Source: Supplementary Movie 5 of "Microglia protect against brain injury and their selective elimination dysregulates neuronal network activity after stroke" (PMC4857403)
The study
The authors remove microglia from the mouse brain with a drug given in the diet (the CSF1R inhibitor PLX3397), and use in vivo two-photon calcium imaging to test what microglia do to neuronal activity and survival, after stroke and in the non-ischaemic brain.

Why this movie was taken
It belongs to the non-ischaemic experiments, in which 100 mM KCl is put on the surface of the cerebral cortex of an isoflurane-anaesthetised mouse. This is the control animal, with its microglia present. Cortical neurons express the calcium sensor GCaMP6s (green, brighter when calcium rises), delivered by a viral vector under the synapsin promoter two weeks earlier; both cell bodies and neuropil can give signal. Single panel, one field, resonant scanning at 31.25 frames per second; the file has fewer distinct frames than that rate would give. The printed clock runs from 00:00 to 01:43, apparently min:s. Whether 00:00 is the moment of KCl application is not stated. No scale bar is visible in the frames supplied.

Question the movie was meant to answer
Does neuronal calcium signal change across this field of cortex with KCl on its surface, and if so when, where and in what pattern?

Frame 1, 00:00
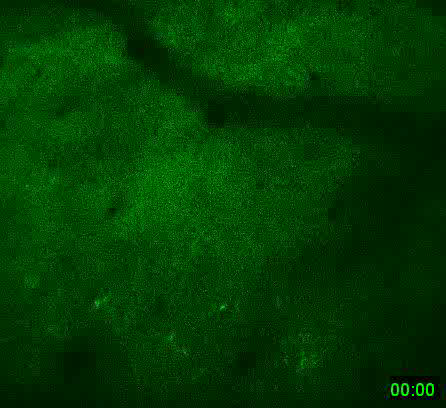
This is the cortex of an anaesthetised mouse, where neuronal cell bodies sit in a dense mesh of dendrites and axons, the neuropil, fed by blood vessels. Neurons hold resting calcium near 100 nM and admit more through voltage-gated channels and NMDA receptors when they fire, so GCaMP6s reports their activity, though too slowly to resolve single spikes in a burst. Rest also depends on low extracellular potassium, about 3 mM, kept there by the Na⁺/K⁺-ATPase and astrocytes. KCl on the surface challenges that balance: potassium diffusing inward should depolarise neurons and, in other work, can ignite a spreading depolarisation that crosses cortex at a few millimetres per minute. Microglia, present here but unlabelled, are the study's variable.

For now the neurons look quiet. GCaMP6s gives a weak, diffuse glow, probably mostly neuropil, with only a few small brighter spots that may be active or strongly expressing cell bodies or processes. No front or synchronised patch is visible. The branching unlabelled band is most likely a surface vessel, which excludes neurons and shadows tissue beneath. The dimmer flank may reflect weaker expression or a different depth, so it need not mean less activity. One frame cannot establish a pre-KCl baseline.

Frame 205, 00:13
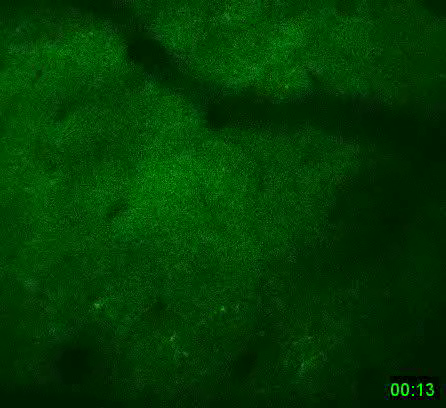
The neurons hold their calcium near the starting level for these 13 seconds: the GCaMP6s glow of the neuropil keeps the same strength and pattern on both sides of the vessel, and no patch or front develops. The small bright spots stay in place and flicker weakly, fading and partly recovering, without a shared lasting rise. That could be sparse activity under isoflurane, but noise or slight focus shifts would look the same.

A spreading depolarisation moving at a few millimetres per minute would cross a few hundred micrometres in roughly ten seconds, so probably none has passed through here. If KCl is already on the surface, uptake by astrocytes and the Na⁺/K⁺-ATPase, with dilution during diffusion, may be keeping potassium below the roughly 10 mM linked to ignition in other work. Equally, it may not yet have been applied or arrived. The vessel shows no clear change in calibre. This steadiness gives a usable reference, though not necessarily a pre-KCl one.

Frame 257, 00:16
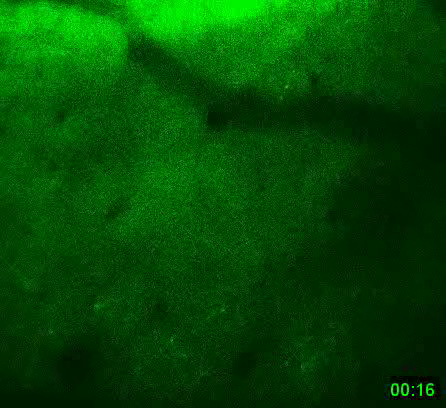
Neurons at the edge of the field, around one end of the vessel, are now taking up calcium en masse. GCaMP6s there barely rises by 00:15, then surges within about a second, saturating in places so that the peak cannot be read. The glow is continuous neuropil rather than scattered cells, and it lies on both sides of the vessel, so a shared signal is recruiting the tissue. Neurons farther in stay near baseline, making the earlier steadiness a usable pre-event reference for them.

This fits the leading edge of a spreading depolarisation arriving from outside the field. In other work, potassium and glutamate released by depolarised neurons push their neighbours past threshold, and calcium floods in through NMDA receptors and voltage-gated channels. KCl diffusing in directly would probably give a slower, graded rise, but locally ignited seizure-like firing remains possible. Continued advance at a few millimetres per minute would favour the wave. Glare along the vessel makes its calibre there unreliable.

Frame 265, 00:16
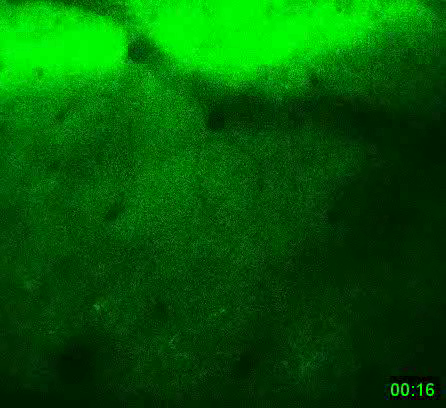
Neurons deeper in the field are now being recruited in sequence. In under a second, the calcium surge moves inward as a broad front on both sides of the vessel, filling neuropil that was near baseline at the start of the interval. Beside one flank, tissue that was only moderately bright also climbs to saturation in place, so local calcium is still rising behind the front. GCaMP6s falls off over a short distance ahead of it, and neurons beyond the vessel's long arm stay near baseline.

This ordered recruitment favours propagation over a field-wide burst: potassium and glutamate from depolarised neurons are probably bringing the next strip to threshold. The saturated boundary covers about an eighth of the field. If the field is a few hundred micrometres across, that is several millimetres per minute, near spreading-depolarisation speed, though in-place brightening inflates the estimate. A seizure wavefront remains possible. The vessel has not clearly stopped the front, which has yet to cross its long arm.

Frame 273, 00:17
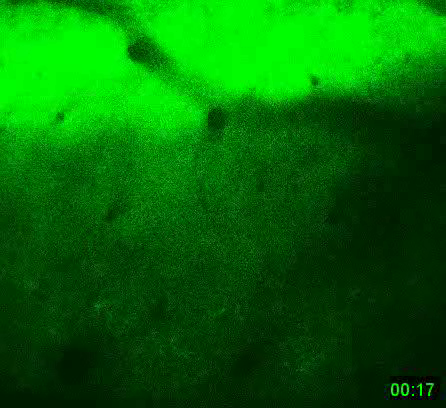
Neurons along the outer side of the vessel's bend now join the calcium surge, and there the front moves inward by roughly a tenth of the field in about half a second, toward the branch point. Recruitment is not a perfectly smooth sweep: a patch of neuropil beside the vessel brightens slightly ahead of the saturated strip before the two merge. Such neurons may cross threshold early through local differences in potassium or glutamate, or simply express more GCaMP6s.

In the wedge between the vessel's arms, already invaded from the entry edge, the surge reaches the near edge of the long arm. Neurons beyond the arm show at most a faint rise, so crossing is still untested. Behind the front GCaMP6s remains saturated, so calcium entry shows no visible recovery yet. Small dark profiles that stay unlit are probably capillaries or cells lacking the sensor.

The continued advance strengthens the wave interpretation, but without a scale its speed cannot distinguish spreading depolarisation from a seizure wavefront.

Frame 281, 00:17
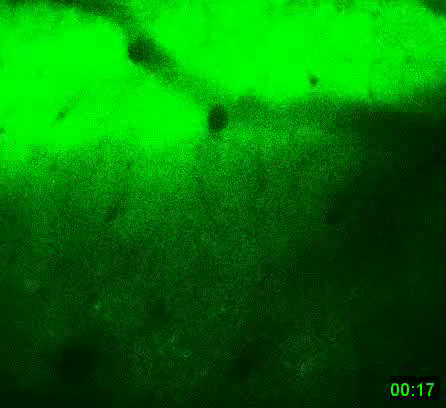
Neurons beyond the vessel's long arm are now beginning to take up calcium, the first good sign that the wave is getting past it. GCaMP6s rises there in a strip along the arm's far edge, strongest near the branch point and still below saturation. The vessel stays darker than this strip, so glare alone is an unlikely explanation. The rise follows a length of the arm rather than only its end, so the wave probably continues through neuropil beneath a surface vessel, though spread around the branch point could contribute.

In the open tissue past the branch point, the bright front advances by about a tenth of the field in half a second, the same pace as before, so the vessel has not slowed it. A band of intermediate GCaMP6s lies ahead. These neurons may be in early calcium entry as potassium and glutamate reach them, though scattered light probably widens the band. Farther neurons remain near baseline, and recruited tissue shows no recovery. The dim flank beyond the arm's outer part has barely responded, perhaps because the wave arrives there later or expression is weaker.

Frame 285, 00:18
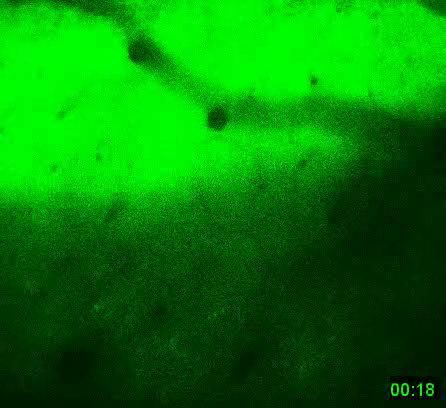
Neurons past the long arm now join the calcium surge in earnest, confirming that the wave gets beyond the vessel. The strip along its far edge climbs close to saturation near the branch point and thickens away from the arm, tapering outward. Because it first brightened along a length of the arm, calcium entry probably passes through neuropil beneath the vessel. The surge also broadens from the branch-point side, so spread around the end may add to it.

In the open tissue, the bright front advances by about another twentieth of the field in only a quarter of a second, so its pace is unchanged, and it straightens as patches that had lagged fill in. That suggests neighbouring neurons cross threshold at slightly different moments but are all recruited, as expected if potassium and glutamate spread locally between them. Neurons farther ahead remain near baseline, those behind show no visible recovery, and the dim outer flank still lags. Persistent calcium loading fits spreading depolarisation, but saturation could hide seizure-like oscillations.

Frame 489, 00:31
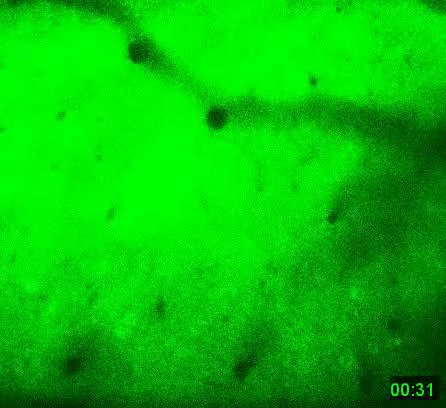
Neurons across the whole field are now held in a raised-calcium state. The wave crosses more than a third of the field between 00:18 and 00:20 and leaves by about 00:22. The once-dim outer flank joins the same slanted front, so it was capable of responding; its persistently lower level suggests weaker expression or shadowing.

Late-recruited tissue peaks as the front passes, loses about a fifth of its rise by 00:25–00:27, then partly climbs again by 00:31. The second rise is gentle and shared by unsaturated tissue whatever its arrival time, so it is not a second front. It may be slower calcium entry while ion gradients remain disturbed, but less absorption by blood could also brighten the tissue. No repeated bursts are visible, which favours spreading depolarisation over seizure, though fast oscillations could escape GCaMP6s.

The vessel's shadow thins along both the segment between the round profiles and the long arm. Most of this comes within about a second of the front, too quickly for constriction to be the likely cause; scattered light and saturation narrow a fixed shadow too. A smaller thinning follows at 00:26–00:31, with the second rise. That could be constriction; in other work, mouse cortical blood flow falls early in KCl-evoked spreading depression (PMC10454766).

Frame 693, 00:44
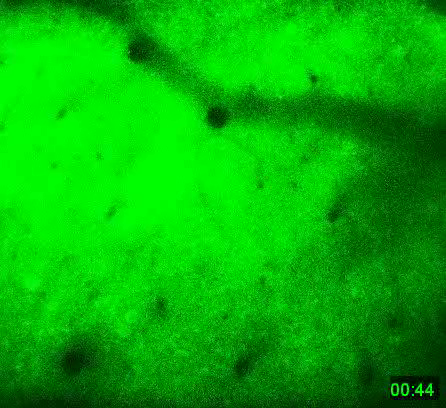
Neurons in the wedge between the vessel's arms, among those recruited early, are starting to clear calcium. Their GCaMP6s signal drops out of saturation gradually over these 13 seconds, most clearly after about 00:39, so recovery is far slower than the surge. Clearing probably needs the Na⁺/K⁺-ATPase to restore ion gradients, so that influx channels close and calcium pumps and Na⁺/Ca²⁺ exchange can export the load. GCaMP6s unbinding adds a delay of only a second or so.

Recovery is uneven. Later-recruited, unsaturated neuropil far from the entry edge stays near its plateau, suggesting recovery may follow recruitment order, while saturation hides any decline across much of the opposite flank. No second front or repeated bursts appear, which still favours spreading depolarisation.

The vessel segment between the round profiles widens again as nearby signal falls. This could be relaxation after constriction, but less scattered light would also reveal a wider shadow, so the earlier constriction remains unproven.

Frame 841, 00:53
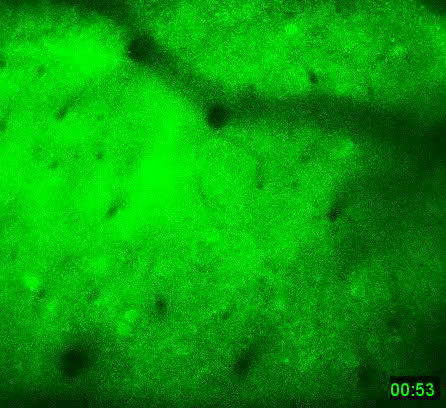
Neurons on the flank opposite the wedge are now visibly clearing calcium too. Their GCaMP6s signal leaves saturation steadily over these nine seconds, first in patches around the small unlit profiles, then across much of the flank, while the wedge keeps fading. The tissue remains far above its starting level, so ion pumping and calcium export are probably still catching up.

The fall has no sharp front, unlike recruitment, but it is not uniform. Where GCaMP6s is unsaturated, early-recruited neuropil loses about a quarter of its remaining excess in this interval and most late-recruited neuropil nearer a sixth to a fifth. That supports recovery in recruitment order without depending on when clipped tissue appears to start. Cells may restore their gradients locally on a staggered schedule, or tissue far from the entry edge may recover more slowly. A strip near the branch point stays saturated longest, but it may simply have more sensor or a higher peak.

A few rounded spots, probably cell bodies, stand out as surrounding neuropil fades. Thin processes clear calcium faster than somata, given their larger surface-to-volume ratio, but stronger expression would look similar. No second wave or repeated bursting appears.

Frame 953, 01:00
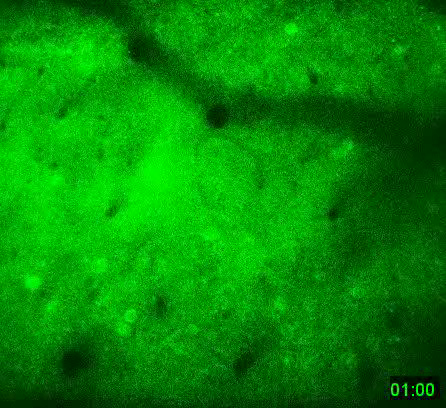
Neurons across the field keep lowering their calcium, about 40 seconds after the wave arrived. GCaMP6s fades smoothly over these seven seconds on the flank opposite the wedge, and the saturated strip near the branch point shrinks to a small core. Wedge and later-recruited neuropil dim too, but most tissue stays well above its starting level. The falling calcium suggests that membrane potential and ion gradients are recovering, but does not show that normal firing has returned; in other work, cortex stays electrically suppressed for minutes after spreading depolarisation.

Several rounded spots, probably somata, hold their signal while the surrounding neuropil loses its own. Stronger expression alone should give a similar fractional fall, so this modestly supports slower somatic clearing, although clipping or a saturated sensor could also hide a decline. Renewed firing in those cells is possible, but no distinct flashes indicate it. No second front appears, consistent with a single wave.

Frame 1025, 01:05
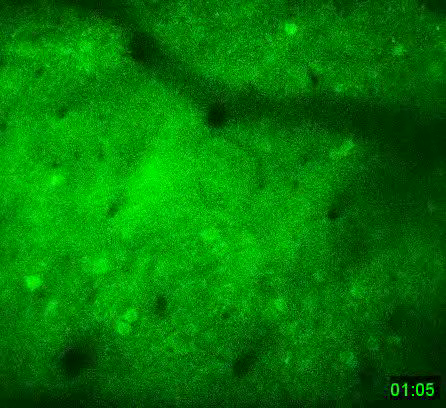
Neurons continue to clear calcium about 45 seconds after the wave arrived, and the last tissue holding GCaMP6s at saturation, beside the branch point, now fades almost completely below clipping. The flank opposite the wedge dims smoothly and in place over these five seconds. Later-recruited neuropil falls less, and not only because it is dimmer: it loses about a sixth to a fifth of its remaining excess, against more than a third near the entry edge. Clearance there is later or slower, perhaps because pumps have had less time, or because this tissue differs in depth and in its mix of cell bodies and processes.

As the neuropil dims, more neurons stand out, and several show pale centres with brighter rims. That pattern fits cytoplasmic GCaMP6s largely excluded from the nucleus, strengthening their identification as somata and suggesting that at least these cells keep this compartment boundary. It does not establish long-term survival. Some bright somata still change little while their surroundings fade, as expected from slower somatic clearing, but a small focus shift could also sharpen them. No new front or distinct flashes appear, so the tissue is still recovering rather than being visibly re-excited.

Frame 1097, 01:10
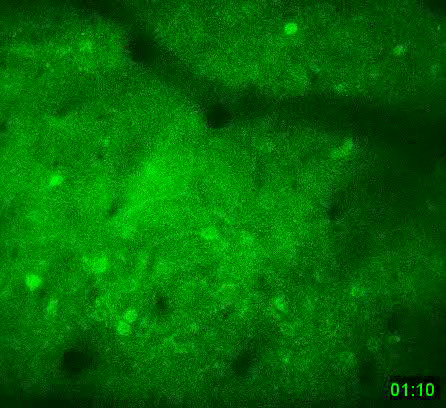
Neurons are still exporting calcium about 50 seconds after the wave arrived. Neuropil GCaMP6s falls smoothly on the flank opposite the wedge, and the last bright strip beside the branch point dims and shrinks where it is. Recovery now shows a clear gradient: neuropil near the entry edge loses nearly half its remaining excess in five seconds, neuropil far from it about a fifth. Early-recruited tissue is therefore nearer its starting level, with no sharp boundary between the two. Each patch is probably restoring its own gradients, with a start or pace that depends on when, or where, it was recruited. The tissue remains above its starting level, so recovery is incomplete.

Somata now stand out sharply. Several hold their signal, but none clearly gains: the cells that look rounder and brighter, including one in the wedge, keep the same GCaMP6s or lose a little while the mesh around them falls by up to about a fifth. Their growing contrast is thus what slow somatic clearing predicts, and needs no renewed calcium entry. A slight depth shift could sharpen some outlines. No synchronised flashes or second front appear, so network re-excitation is not evident.

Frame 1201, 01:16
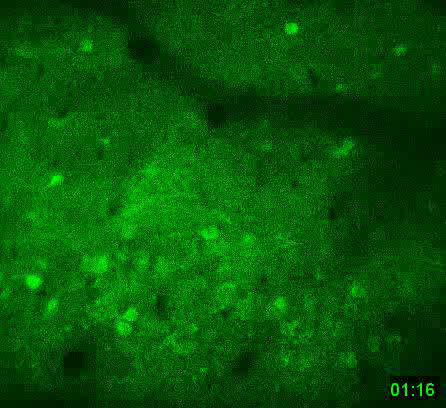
Neuropil throughout the field is shedding its calcium load, nearly a minute after the wave arrived. GCaMP6s falls smoothly and in place over these six seconds, on the flank opposite the wedge, in the wedge and in the strip beside the branch point, which now barely stands out. Tissue near the entry edge loses about two-thirds of its remaining excess and is almost back at its starting level, while tissue far from it loses only about a quarter. The decline fits continuing export by calcium pumps and Na⁺/Ca²⁺ exchange as sodium and potassium gradients recover, earlier where the wave came first.

The somata diverge further from this trend: several stay bright while the mesh around them darkens. Some are filled evenly, without a pale nucleus. In other GCaMP work, nuclear filling often marks heavy sensor expression or poor health, but most of these cells were only slightly brighter than the mesh before the wave. Steady, heavy expression alone therefore does not explain them; slow clearing does better, and injury remains possible. No second front or shared flashes appear, so recovery continues without visible network re-excitation.

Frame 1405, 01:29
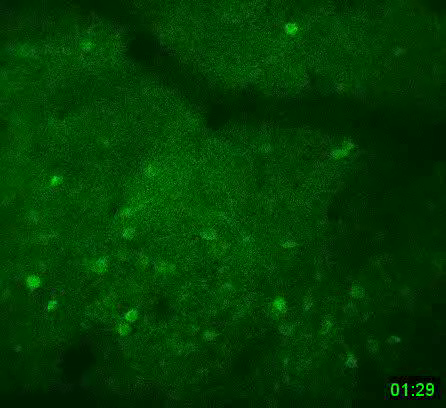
Many cell bodies now join the neuropil in clearing calcium, a little over a minute after the wave arrived. The mesh keeps dimming smoothly and in place over these 13 seconds. Tissue near the entry edge is already at its starting glow, so most of the change is in late-recruited neuropil, which now sheds most of its remaining excess, and the last strip beside the branch point all but merges with its surroundings. Somata that had stayed bright fade later and unevenly: the many far from the entry edge lose much of their signal after about 01:21, some small ones in the wedge faded sooner, and a few hold theirs.

This delayed fall supports slow somatic clearing. Among somata, too, those recruited early tend to recover first, though with exceptions such as the brightest cell in the wedge. The holdouts may have more calcium to export, more sensor, or injury; this interval cannot separate these. A few small cells sharpen, probably through lower background or a slight depth shift. No second front or shared flashes appear, so ion gradients are probably recovering, though low calcium could also reflect the silence that follows spreading depolarisation in other work.

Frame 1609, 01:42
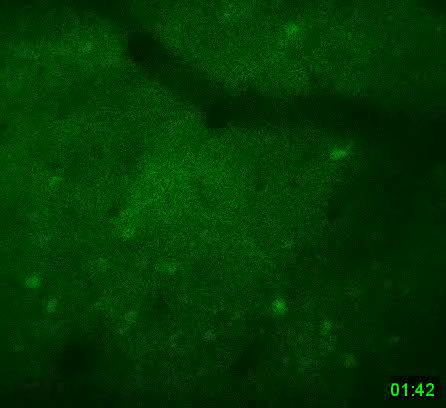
Cell bodies are now completing much of the calcium clearance that the neuropil carried out earlier, almost 90 seconds after the wave arrived. Bright somata fade steadily and in place over these 13 seconds: a neighbouring pair in the late-recruited tissue nearly merges with the mesh, and the bright cell in the wedge loses most of its contrast. The neuropil changes much less and is close to its weak starting glow, so bleaching alone is an unlikely cause; a slight depth shift could exaggerate the loss.

Because even the holdouts dim, slow export from their larger volume explains them better than fixed heavy expression or irreversible calcium overload. A few still glow, so recovery is incomplete there; the brightest remaining soma lies in late-recruited tissue and is still about twice its starting brightness. The fine bright processes that flickered before the wave have not returned, although the mesh around them has. That could be the silence known after spreading depolarisation, or those processes may have slipped out of the plane.

No second front appears. With microglia present, this cortex shows a single wave within this recording and near-complete calcium recovery, although restored firing and long-term survival remain untested.

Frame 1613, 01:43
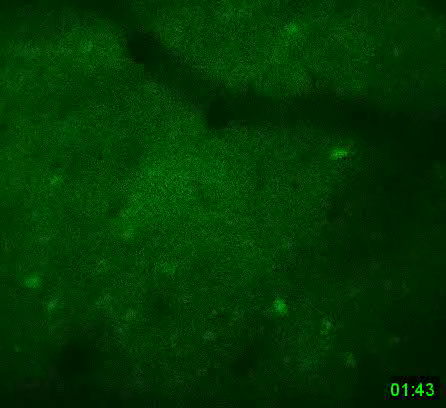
Neurons show no resolvable calcium change in this final second: the neuropil keeps its weak glow and the same few somata stay bright, with differences no larger than frame-to-frame noise. Clearance at this stage takes tens of seconds, so one second of steadiness does not mean those somata have stopped exporting calcium.

Over the whole recording, neurons here are recruited by one front that crosses in about six seconds, hold raised calcium, then recover over more than a minute, neuropil mostly before somata. Recovery keeps the order of recruitment but stretches it: early- and late-recruited neuropil are recruited some three or four seconds apart and reach half-recovery about nine seconds apart. Fast spread from neighbour to neighbour followed by slow, staggered recovery best fits spreading depolarisation, probably sustained by local potassium and glutamate release and ended as pumps restore ion gradients. Without voltage or potassium recordings, that remains an inference.

The single wave applies only to this window: in other work, continuous KCl often triggers several waves (PMC8047013), so a later one could be missed. Any role for microglia needs the depleted animals for comparison.

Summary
Neurons keep resting calcium low by pumping it out while the Na⁺/K⁺-ATPase and astrocytes hold extracellular potassium down. Here that balance holds until about 00:15, with weak neuropil GCaMP6s. A calcium surge then enters from one edge and recruits neurons strip by strip at a nearly steady pace, just under a fifth of the field per second. It gets beyond the vessel's long arm by 00:17–00:18 and leaves the field by about 00:22. Depolarised neurons probably release potassium and glutamate that bring their neighbours to threshold, opening NMDA receptors and voltage-gated channels. Late-recruited tissue dips from its peak by about 00:26, then rises gently again, and calcium is high across the field at 00:31. The wedge between the vessel's arms visibly begins recovering after about 00:39, and the opposite flank by 00:53, though saturation hides earlier declines. Recovery has no sharp front but follows the order of recruitment: unsaturated neuropil half-recovers at about 00:58 near the entry edge and about 01:07 far from it. Neuropil nears its starting glow by about 01:29, while many somata clear later and a few still glow at 01:43. Spreading depolarisation fits best, but without voltage or potassium recordings it remains an inference.

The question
Yes: neuronal calcium rises across the whole field, as one travelling front followed by slow, ordered recovery. The steady signal at 00:00–00:13 gives the reference; 00:16–00:22 shows ordered recruitment on both sides of the vessel, 00:31 the field-wide rise, and 00:44–01:43 the recovery. The movie clearly answers whether, where and in what pattern calcium changes on its own clock. It only partly answers when, because the KCl application time is unstated. It cannot prove that KCl caused the wave, give a calibrated speed or true peak, exclude later waves, or show what microglia contribute without the depleted animals.

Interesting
Late-recruited neuropil recovers about nine seconds after early-recruited neuropil although the wave reached it only three or four seconds later. Calcium may be held longer there, or the tissue may differ: it shows more somata and may lie at a different depth. The order is well supported; its cause is not. Imaging a wave entering from the opposite edge would separate these.

Some somata stay bright after their surrounding neuropil fades (01:10–01:43), and most were only slightly brighter than the mesh at 00:00. This could be slower calcium clearance from larger cell bodies, or cell-specific stress. Delayed fading is well supported; its cause is not. Longer, unsaturated imaging with a calcium-insensitive reference and a cell-death marker would separate these.

Neuropil ends close to its starting level, slightly below it in most places, especially near the entry edge, and the fine bright processes seen before the wave do not return. This could mean suppressed activity after the wave, but bleaching or a depth shift could explain it; my confidence is low. Simultaneous electrical recording with a reference fluorophore would test it.

The vessel's shadow narrows along both the segment between the round profiles and the long arm, mostly as the front passes and slightly more at 00:26–00:31, then widens as nearby signal falls. Scattered light and saturation probably explain the first step; the second, coinciding with the gentle second rise in signal, could be transient constriction, with low confidence. A plasma dye would measure its calibre directly, and blocking constriction would test whether it slows calcium recovery.

